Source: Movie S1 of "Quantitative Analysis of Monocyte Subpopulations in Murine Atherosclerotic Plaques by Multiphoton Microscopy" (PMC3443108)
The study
The authors combine fluorescent-bead labelling of blood monocytes with multiphoton microscopy to examine monocyte subpopulations in mouse atherosclerotic plaques, in excised tissue and in living animals.

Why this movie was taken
It is part of the intravital work. An anaesthetised ApoE−/− female mouse, kept on a high-fat diet for one year, had its abdominal aorta exposed and a plaque region imaged. Intravenous 1-µm green-fluorescent beads label non-classical (Gr1lo) monocytes; recruitment was imaged 2 h after injection. Green marks bead signal. The grey background is not explained; it is probably tissue signal from the same channel (490 to 530 nm emission, 800 nm excitation, 10x/0.4 NA objective). Single panel, 50 frames covering 53 s, so about 1 s per frame if evenly spaced. No scale bar or clock, and no structure is labelled. Breathing and other animal movements can shift or distort the image, and objects moving during the raster scan may be drawn as lines.

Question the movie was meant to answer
Can bead-labelled monocytes be seen at a plaque in a living mouse, and how do they behave over time?

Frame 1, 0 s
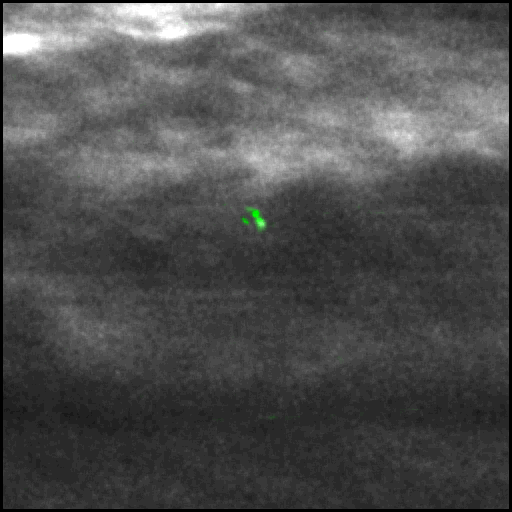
This is the abdominal aorta wall of a living ApoE−/− mouse, in which poor clearance of remnant lipoproteins and a year of high-fat feeding drive lipid into the intima. In such lesions, activated endothelium generally displays adhesion molecules and chemokines that slow, arrest and admit blood monocytes, many of which become macrophages and foam cells. Here the circulating phagocytes have been offered 1-µm fluorescent beads. Gr1lo monocytes that engulf them carry the label, so bead signal stands in for the cell, whose own outline is invisible. Two hours after injection, the experiment asks whether such cells can be seen at a plaque, and whether they stay, crawl or wash away.

At the start, one compact bead cluster of two or three adjoining spots, with a smaller one beside it, sits just beyond the edge of the brighter, banded tissue. That tissue is probably autofluorescent wall matrix such as elastin; whether the darker zone is lumen or dim plaque cannot be told. The cluster could be one monocyte holding several beads, neighbouring labelled cells, or free beads stuck to the wall. Its compact, unsmeared shape suggests something held in place, but one frame cannot prove adhesion. The faint streaks nearby could be beads moving in blood, or just noise.

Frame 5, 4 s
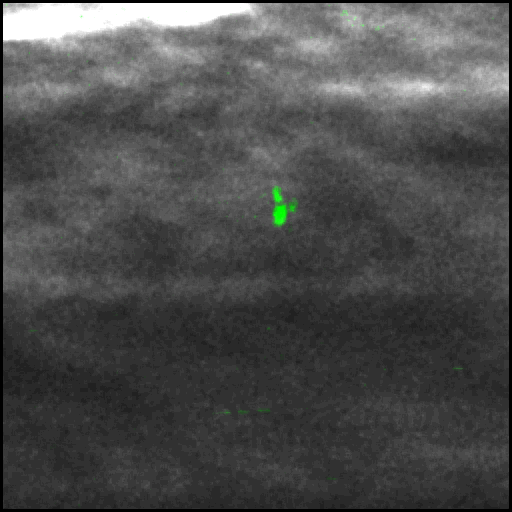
The bead cluster is being held at the wall while other labelled material passes it in the blood. It stays at nearly the same place relative to the tissue in every frame, even though the wall shifts and changes brightness as pulse and breathing probably move it through the focal plane. Its outline switches between compact and branched within a second, and the branched form returns, so this is more likely fixed beads sampled at different depths or distorted by motion than a monocyte changing shape. Patrolling monocytes are known to crawl at about 12 µm per minute in microvessels and 36 µm per minute in arteries (PMC5742122). Over 4 s that is under 3 µm, so crawling could easily be hidden by the wall's movement here.

At 2 s a long, slightly oblique streak crosses the darker zone and is gone by the next frame, as expected for a free bead or bead-carrying cell drawn out by scanning while it flows. This favours flowing blood in that region. The cluster's place "beyond the edge" of the bright tissue now looks depth-dependent, since grey tissue surrounds it in the current frame.

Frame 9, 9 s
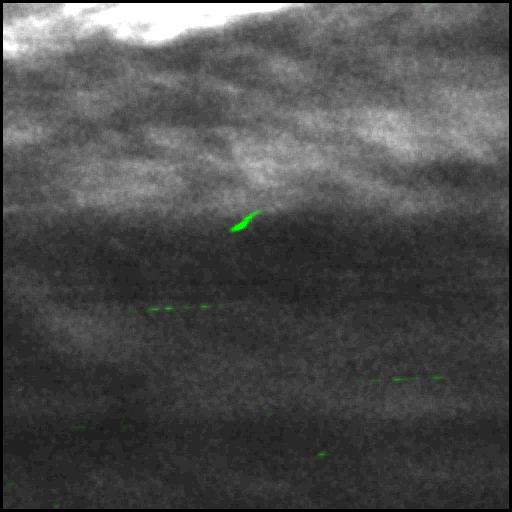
The wall keeps hold of the labelled cluster despite a large tissue movement. At 6 s the cluster disappears as the banded wall shifts and the zone beyond it darkens, probably because breathing carries the site out of the focal plane. By 8 s it is back as a compact pair, and compared with 4 s both the cluster and the nearby tissue bands have moved the same way along the wall. Moving with its surroundings argues for attachment, or lodging within the plaque, rather than crawling. Its oblique stretch at 9 s is most likely tissue motion during scanning, although a cell pulled by flow cannot be excluded.

At 6 s a second patch of signal sharpens in the brightest tissue, where faint specks lay at 4 s while the cluster was visible. It may be another labelled site, or bright autofluorescence. Several near-parallel dashed streaks reach the darker zone at 9 s, strengthening the case for bead-labelled material, free or inside cells, flowing along a common axis.

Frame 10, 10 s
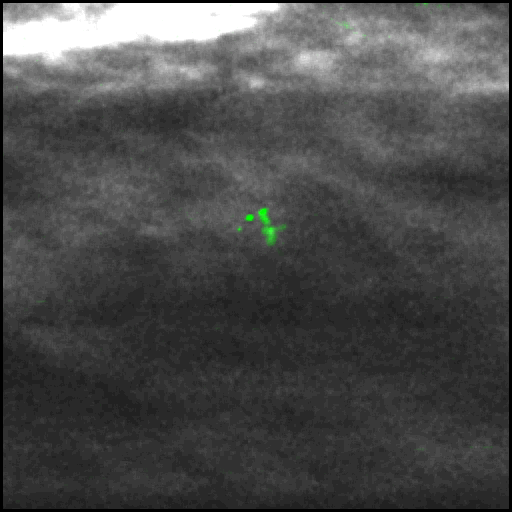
The wall still holds the labelled cluster, which returns from its oblique stretch at 9 s to a branched group with two separate spots beside it, at nearly the same site. A recovery this quick fits scanning during tissue movement better than a monocyte pulled out by flow, since a dragged cell would more likely end up displaced or detached. The branched arrangement seen around 4 s has broadly returned, which suggests several beads in fixed relative positions at slightly different depths. They could sit in one monocyte, in a small group of monocytes, or free on the wall; without a cell outline or scale these cannot be separated.

The tissue around the cluster has dimmed and its bands have rearranged, so the plane probably now cuts a different depth of the wall. The dashed streaks of passing material have almost gone, leaving only faint traces. That may reflect this depth change or the sparse passage of beads, and need not mean blood flow slowed.

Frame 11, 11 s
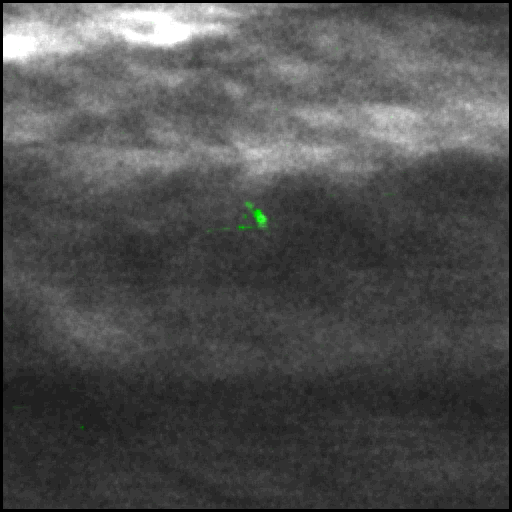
The wall still holds the labelled cluster, now a compact oblique pair with a fainter spot at its upper end, only slightly displaced from its site at 10 s. The tissue immediately around it shifts slightly in the same direction, which fits a cluster attached to the wall or lodged in it. The bright bands farther out change much more, brightening and reaching almost to the cluster, so the wall has probably also tilted or shifted in depth. Agreement with the nearest tissue, together with persistence at one site, therefore continues to support the attachment suggested at 9 s.

A thin, broken streak now runs from the cluster's lower end, roughly along the axis of the earlier streaks. It could be a bead or labelled cell passing in blood, but it begins where the cluster's lower limb lay at 10 s, so a jerk of the tissue during scanning may have smeared that limb. A monocyte extending a process this far within a second is very unlikely. Short, faint dashes elsewhere remain compatible with sparse flowing label or noise.

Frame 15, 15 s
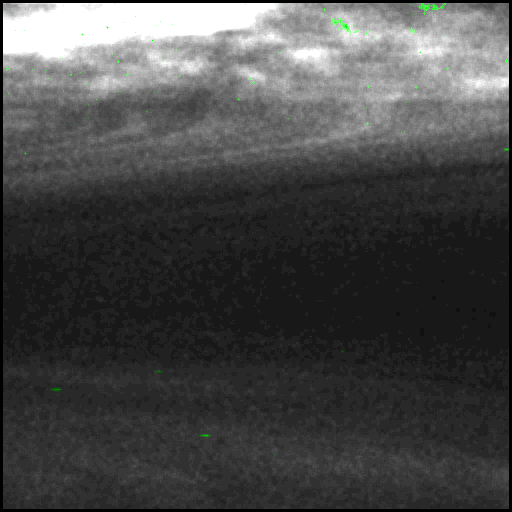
The wall keeps the labelled cluster through 14 s, then moves it out of view, most likely without releasing it. The cluster opens into its branched group with separate spots at 12 s, as at 4 and 10 s, closes to a compact group at 13 s, and smears obliquely at 14 s. At 15 s it is gone, but the surrounding tissue has been replaced too, by finely lined wall beside a very dark zone, much as at 6 s. That favours tissue displacement over detachment, though only its return would settle this.

At 14 s long, curved streaks cross the darker zone, far longer than the cluster's smear, so they probably mark beads or labelled cells carried by blood.

The patch in the brightest tissue appears at 12 s alongside the cluster, so it is a separate source. By 15 s scattered specks surround it, making bright autofluorescence or noise more plausible than a second monocyte site.

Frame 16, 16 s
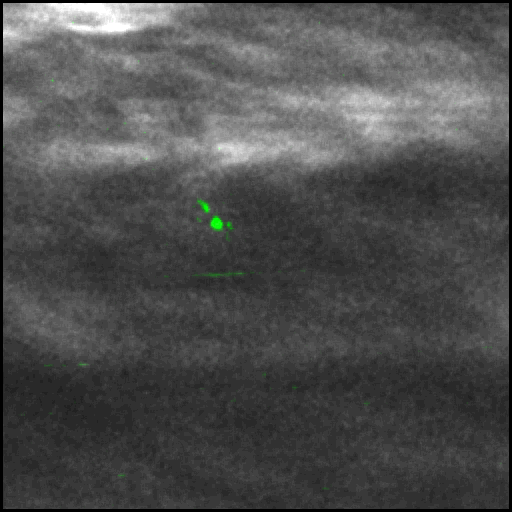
The wall had kept its labelled cluster through the excursion at 15 s. The group is back beside the banded tissue, with a rounded main spot flanked by an oblique limb and a smaller spot, broadly the arrangement seen before. The wall has not fully settled: group and tissue both lie displaced along the wall in the same direction compared with 14 s, the group by about two widths of its main spot. A detached monocyte would be unlikely to be replaced within a second by so similar a group beside the same tissue, so displacement of the tissue best explains both disappearances. Deep breaths could cause these excursions, but one frame per second is too coarse to time breathing reliably. Firm retention fits an arrested monocyte, although beads stuck to the wall or lodged in plaque would behave the same way.

A faint streak now lies below the cluster, separate from it and nearly parallel to the wall, so it probably marks label carried in blood rather than a smeared limb. The specks in the brighter tissue have thinned as that tissue dimmed.

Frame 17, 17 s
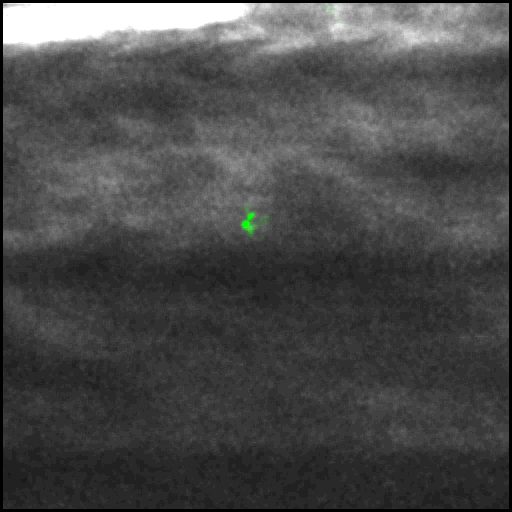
The wall swings back after the excursion and brings its labelled cluster with it. In one second the group shifts along the wall by two to three widths of its main spot, returning almost exactly to where it lay at 14 s, before it was lost from view. Tissue around it, including the darker pocket beside the cluster, shifts the same way, which favours tissue displacement. Since the main spot holds at least one 1-µm bead, the shift is 2 µm or more, at least three times the 36 µm per minute known for patrolling in mouse arteries (PMC5742122), so crawling cannot explain it. A brief roll along the endothelium is not formally excluded, but it would have to end by chance at the earlier position.

The group has folded into a tight, hooked arrangement with faint, blurred spots around it, as expected if several beads lie at different depths and some are now out of focus. Grey tissue now surrounds it, again making its place at the wall's edge depth-dependent. No streaks of passing label are visible, but a changed plane or sparse beads could explain that without any change in blood flow.

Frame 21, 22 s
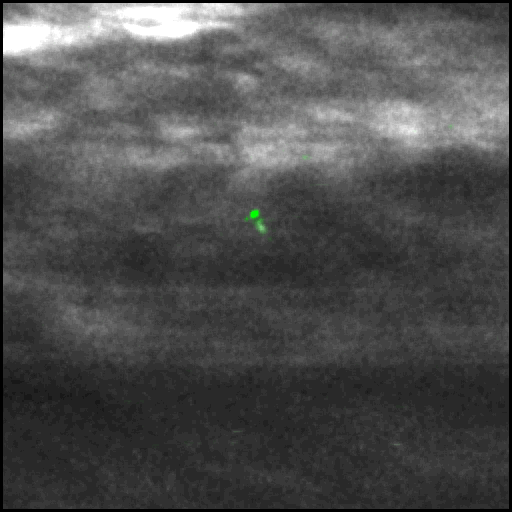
The wall swings back and forth and carries its labelled cluster with it, without releasing it. From 17 to 21 s the group ends up displaced along the wall, then moves partway back by 22 s. A monocyte rolling in blood would be expected to keep travelling downstream, so this reversal counts against the roll left open at 17 s. The patch in the brightest tissue, visible at 17 s and again at 21 s, shifts the same way by a similar distance, so both seem tied to moving tissue.

Because that patch recurs when a similar plane returns, I would now weigh noise less for it; a fixed autofluorescent source or a second bead site both remain possible. The cluster passes from compact at 18 s through an oblique stretch at 19 s to its branched form at 21 s, then a sharp spot with a fainter limb, consistent with several retained beads sampled at changing depth and motion. Only faint short dashes hint at passing label.

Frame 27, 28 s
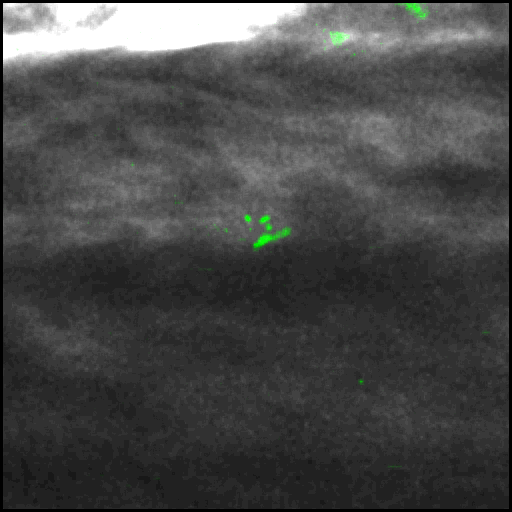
The wall still holds its labelled group, and shows more of it when tissue motion brings the right depth into focus. The group spreads into many spots at 23 s, with a separate cluster alongside, and again at 28 s, but between these it is a compact pair at nearly the same site. Monocytes could not gather and disperse repeatedly in seconds, so several retained beads at different depths explain this better, perhaps in more than one cell. Motion during scanning could also draw one bead twice.

At 25 s the finely lined wall and very dark zone return, leaving one small spot near the site, and the pair is back at 26 s. Similar excursions came at 6 and 15 s. The dark zone fills about half the frame each time and is absent from the frames between, so a slow movement every 9 to 10 s, such as an occasional deep breath, is likelier than rapid breathing caught by chance.

The patch in the bright tissue reappears with the spread form. A second patch farther along is also clear at 28 s, as it was at 15 s. Most unsaturated tissue of similar grey lacks this signal, so brightness alone explains the patches poorly; the saturated tissue cannot be judged, because signal over it would not be displayed. More bead sites become likelier, though fixed autofluorescence remains possible. Streaks at 24 and 25 s suggest label is still passing in blood.

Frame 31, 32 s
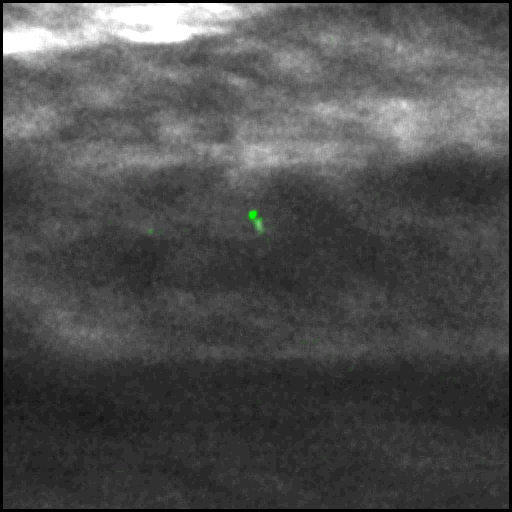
The wall still retains the labelled group, and tissue motion decides how many of its beads are in focus. The spread group of 28 s narrows to a bright spot with a fainter limb at 29 s and to a single spot, shifted along the wall, at 30 s. The branched group with separate small spots is back near the old site at 31 s, and by 32 s the bright spot and fainter limb recur. A monocyte that shed beads or was carried off could not restore this arrangement within a second, so the single spot reflects a changed plane or tissue position. The 32 s view repeats that of 22 s, with the group within about a tenth of its main spot's width of the same place and nearby tissue shifted by less than half a width. Comparing like views thus removes much of the motion and shows no clear crawling over 10 s, though slow creeping could still be missed.

The patch in the bright tissue vanishes at 29 s and returns faintly at 31 s with the branched form, so its visibility again depends on plane; its identity stays open.

A short oblique streak at 30 s and a dashed one at 31 s, both well away from the group, probably mark sparse label passing in blood while the group stays put.

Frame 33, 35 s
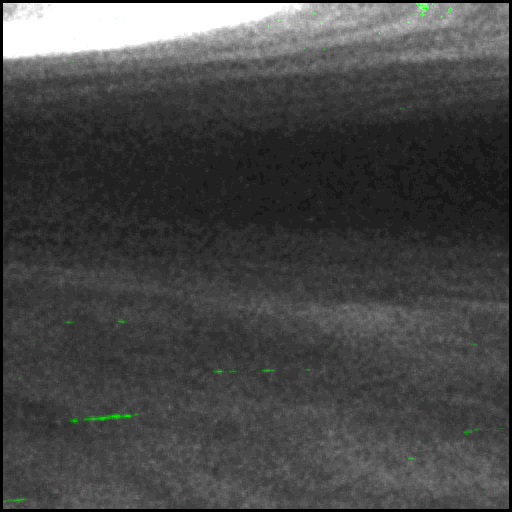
The wall swings out of view again, taking its retained labelled group with it, and this exposes blood carrying label past the site. At 34 s the group fans into many spots near its usual place. By 35 s it is out of view and the finely lined wall and very dark band have replaced the surrounding tissue, so loss of the plane explains this better than detachment, pending its return. Excursions at 6, 15, 25 and 35 s are nearly regular, which strengthens the idea of a slow, repeated movement about every 10 s, such as an occasional deep breath. Only the patch in the outer bright tissue, seen before with the spread form, still shows a compact set of spots.

Streaks and rows of dashes now run nearly parallel to the wall, almost all in the grey region beyond the dark band. This corrects my earlier readiness to equate darkness with lumen: the grey region is probably flowing blood, and the dark band may be wall, another layer, or simply the part of the scan made while the tissue was displaced. One passing object might leave several dashes, so they cannot be counted as monocytes.

The oblique line through the group at 34 s could be motion smear or passing label.

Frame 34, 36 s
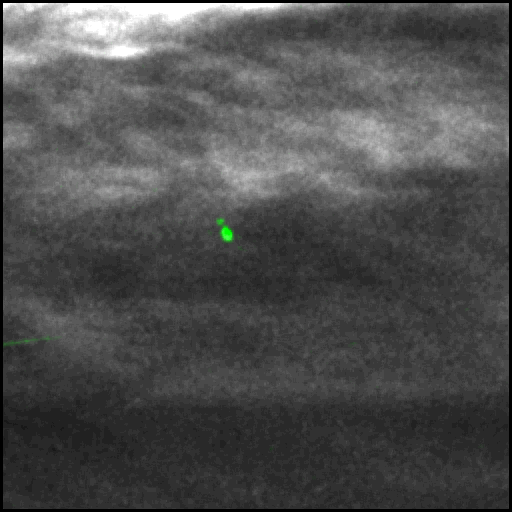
The wall has kept its labelled group through the excursion at 35 s: a bright oval spot with a small one touching it is back beside the banded tissue, and that tissue has returned with it. Both lie displaced in the same direction compared with 32 s, the group by about two widths of its main spot, as after the excursion at 15 s, so the wall is probably still settling. This is the fourth such loss and return, which makes release and chance replacement by another monocyte very unlikely. The return takes no more than a second, far too fast for crawling.

The compact set of spots in the outer bright tissue at 35 s was not this group carried sideways, since it lay where the second bright-tissue patch had already appeared at 28 and 34 s. It is no longer visible now, as expected for a patch that comes and goes with the plane.

The many streaks of passing label have dropped to one faint line, still nearly parallel to the wall. The plane has changed so completely that this probably reflects which part of the blood is sampled rather than slower flow.

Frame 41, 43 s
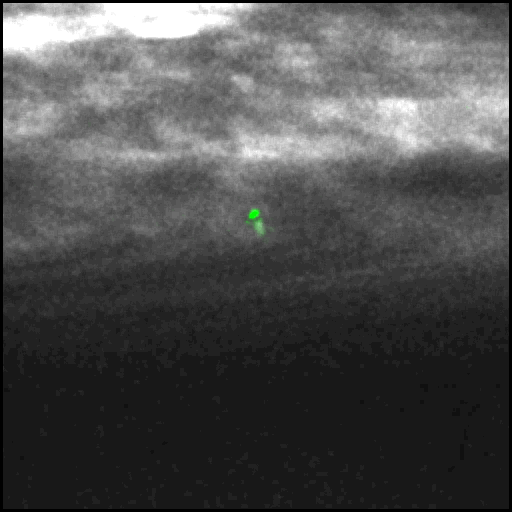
The wall continues to hold its labelled group, and a repeating tissue movement appears to set both its position and how many beads are in focus. The group opens into a similar branched arrangement, with small spots alongside, at 37, 39 and 42 s, each time displaced along the wall from its compact views: a compact group at 38 s and a single oblique spot at 41 s. Position and shape changing together fit pulse or breathing moving the wall through the focal plane; a crawling monocyte should show steady drift instead.

The patches in the bright tissue appear with the branched form, faintly at 37 s, so they probably lie fixed at a matching depth. Dashes at 37 s suggest label passing in blood.

At 43 s the bright spot with a paler lower limb repeats the views of 22 and 32 s and lies within about a tenth of the spot's width of the same place, so the limb has not faded for good. Beyond the wall, faint slanting lines give way to near-black, as in the excursions at 6, 15, 25 and 35 s. The next excursion has therefore probably begun partway through this scan, after the group was recorded, in keeping with the roughly 10 s rhythm.

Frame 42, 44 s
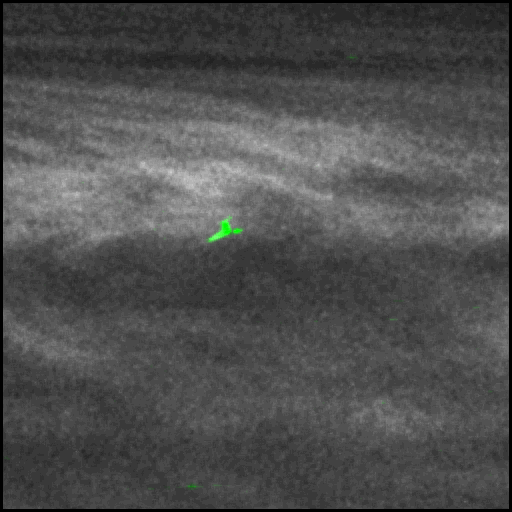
The wall still holds its labelled group as the excursion that began during the 43 s scan comes to an end. The outermost part of the view, scanned first, is dark and finely lined in place of the usual saturated bright tissue; the wall beyond it regains its grey signal before the scan reaches the group. The excursion, at 43 to 44 s, fits the roughly 10 s rhythm. The group went unsampled during most of it, so its presence in both frames does not show that it stayed in view throughout.

Within a second the compact spot and pale limb become a bright wedge with a tapering oblique limb and a small spot beside it, shifted along the wall by about two widths of the main spot. Nearby tissue shifts the same way by a similar amount, and a similar offset followed the excursions at 15 and 35 s. Movement of the still-settling wall during scanning therefore explains this better than a monocyte spreading or crawling.

A few faint dashes lie in the grey region, possibly label passing in blood, but a similar one lies in the outer lined tissue, so some may be noise.

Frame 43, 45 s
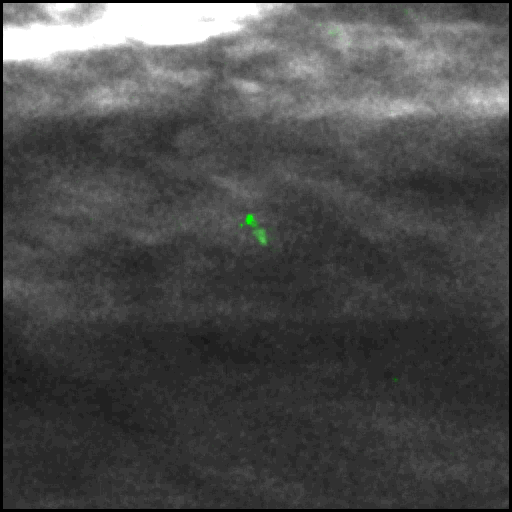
The wall settles after the excursion at 43 to 44 s and brings its labelled group back with it. The bright spot with a dimmer limb and a tiny neighbour lies, along the wall, within a tenth of a spot-width of where it was at 43 s, before the excursion, in much the same arrangement. In one second it has moved two to three widths of the main spot from its place at 44 s, and the tissue around it has moved in the same direction by a similar amount. The saturated structure at the outer edge, absent only at 44 s, is back too; it is probably strongly autofluorescent tissue, perhaps elastin-rich wall or perivascular fat.

This return of group and tissue together strengthens the reading of the earlier losses as displacement rather than detachment. The limb slants differently from the tapering limb at 44 s but much as at 43 s, so the 44 s wedge was probably smeared by motion during scanning; a monocyte remodelling and reverting within two seconds is very unlikely.

No clear streaks mark label passing in blood, which says little about flow, since passing beads are sparse and depend on the plane.

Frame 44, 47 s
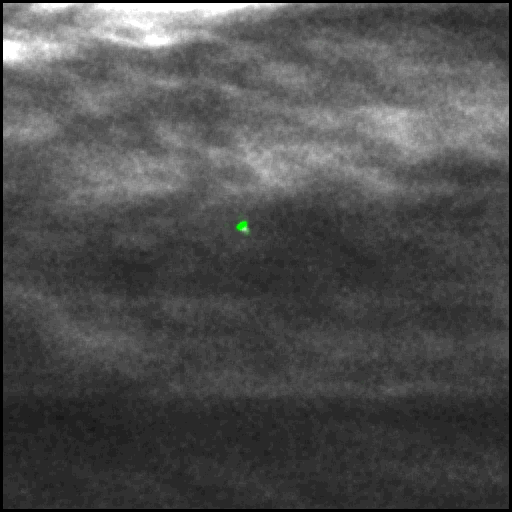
The wall still holds its labelled group while the fast movement, by pulse or breathing, carries on after the excursion at 43 to 44 s. From the spot with a dimmer limb, the group closes to one compact spot with a pale companion at its edge, about one spot-width along the wall from its place at 45 s. The limb has gone without leaving a displaced fragment, which fits motion during scanning or a bead leaving focus better than a monocyte retracting a process.

The bright bands again reach almost to the group, as at 41 s. Group and nearby tissue both lie within a fraction of a spot-width of their 41 s positions, so the wall has come back to nearly the same place with its label still attached. The excursion in between did not dislodge it, which fits firm arrest or lodging, though not which of the two. The pale companion is probably a partly focused bead, though autofluorescent material is possible.

No streaks of passing label are visible, which says little about blood flow.

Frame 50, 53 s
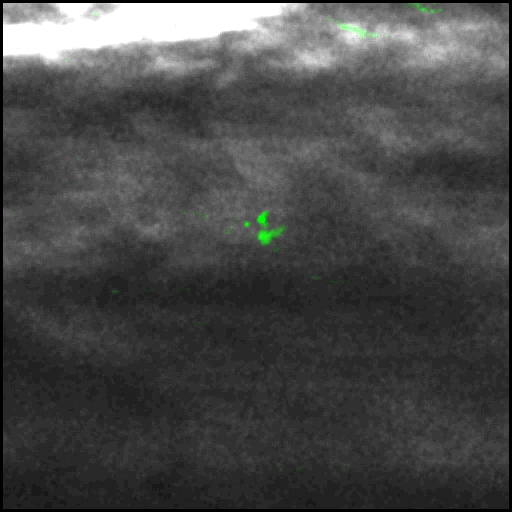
The wall still holds its labelled group, and its motion switches the group between repeatable views. At 48, 51 and 53 s the group is branched, in nearly the same place, and at 50 s it is drawn into an oblique bar. At 47 and 49 s it is a compact spot with a pale companion or limb, and it is compact again at 52 s, all displaced along the wall. The branched view comes with the patches in the outer bright tissue, the compact view with bright bands close to the group. Tissue brightness repeats every five frames, about 5 s, and steps two to three times within each scan, so a fast rhythm, pulse or rapid breathing, is probably being sampled at five recurring phases. Monocytes could not rebuild such shapes within a second; different retained beads at different depths probably produce them.

At 49 s the group lies within about a tenth of a spot-width of its place at 0, 11, 22, 32 and 43 s in like views, and compared with nearby tissue it shows no consistent drift across views. That fits firmly arrested monocytes. Steady crawling at the 36 µm per minute known for mouse arteries (PMC5742122) would have covered nearly 30 µm and would probably have shown; slower or meandering movement could be missed, and beads stuck in plaque would look alike. Faint dashes at 48 and 53 s may be label still passing in blood. Labelled material at the site is therefore visible and retained in the living mouse; entry into the plaque was not seen.

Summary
In this aorta, lipid-laden lesions would be expected to keep activated endothelium recruiting monocytes, and engulfed beads make Gr1lo cells visible. Over 53 s the wall retained one bead-labelled group while two movements carried it through the focal plane. A fast rhythm, probably pulse or rapid breathing, steps two to three times within each scan and brings back the same view about every 5 s. The group was compact at 0 s, spread into many spots at 23 and 28 s, a bright spot with a paler limb at 22, 32 and 43 s, and branched again at 53 s. Reversals within a second mark retained beads sampled at different depths and smeared by motion, rather than monocytes remodelling. A slower excursion, perhaps an occasional deep breath, came about every 10 s, at 6, 15, 25, 35 and 43 to 44 s. The first four took the group out of view, except for one small spot at 25 s, and it returned each time with its tissue; the fifth fell mostly between two scans of the group. After excursions, group and tissue sat displaced in the same direction at 16, 36 and 44 s, then swung back, so displacement explains the losses better than detachment. Streaks, clearest at 9, 14 and 35 s, probably mark label carried in blood. No arrest, release, crawling or entry into plaque was seen.

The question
The movie answers partly. Bead-labelled material is clearly visible at the imaged site in the living mouse, at 0, 11, 28, 43 and 53 s among others, and it stays while other label probably passes (9, 14, 35 s). Its returns at 16, 26 and 36 s, and its place within about a tenth of a spot-width in like views from 0 to 49 s, show firm retention. That fits arrested monocytes, but no cell outline or subset marker is shown, so free beads stuck to the wall or lodged in plaque remain possible. Circulating neutrophils can also take up injected 1-µm beads (PMC7725697). The plaque boundary is not marked either. Steady crawling at 36 µm per minute, known from mouse arteries (PMC5742122), would probably have shown, but slower or meandering movement could be missed without a scale and with the tissue changing depth. Recruitment itself was not captured.

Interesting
First, the retained group contains several spots at repeatable relative positions (branched at 39 and 53 s; spot and limb at 22, 32 and 43 s). It may be a local cluster of monocytes at a favoured adhesion site, or one bead-rich cell. I am confident of multiple beads, unsure of cell number. Gated z-stacks with a membrane or nuclear label, then Gr1 and CD68 staining of the same site, would decide.

Second, two patches in the outer bright tissue recur with the branched view (28, 53 s) and lie at nearly fixed sites. They could be bead-bearing phagocytes outside the lumen, or autofluorescence. Most similarly bright unsaturated tissue lacks the signal, but saturated tissue cannot be judged. Confidence is low. Spectral imaging and a mouse without beads would separate these.

Third, label probably still circulates 2 h after injection. Liver and spleen phagocytes usually clear free beads quickly, so passing label may ride in leukocytes, a possible continuing supply for recruitment. I am moderately sure label passes, unsure of its carrier. Timed blood cytometry and fast line scans with a plasma dye would test this.

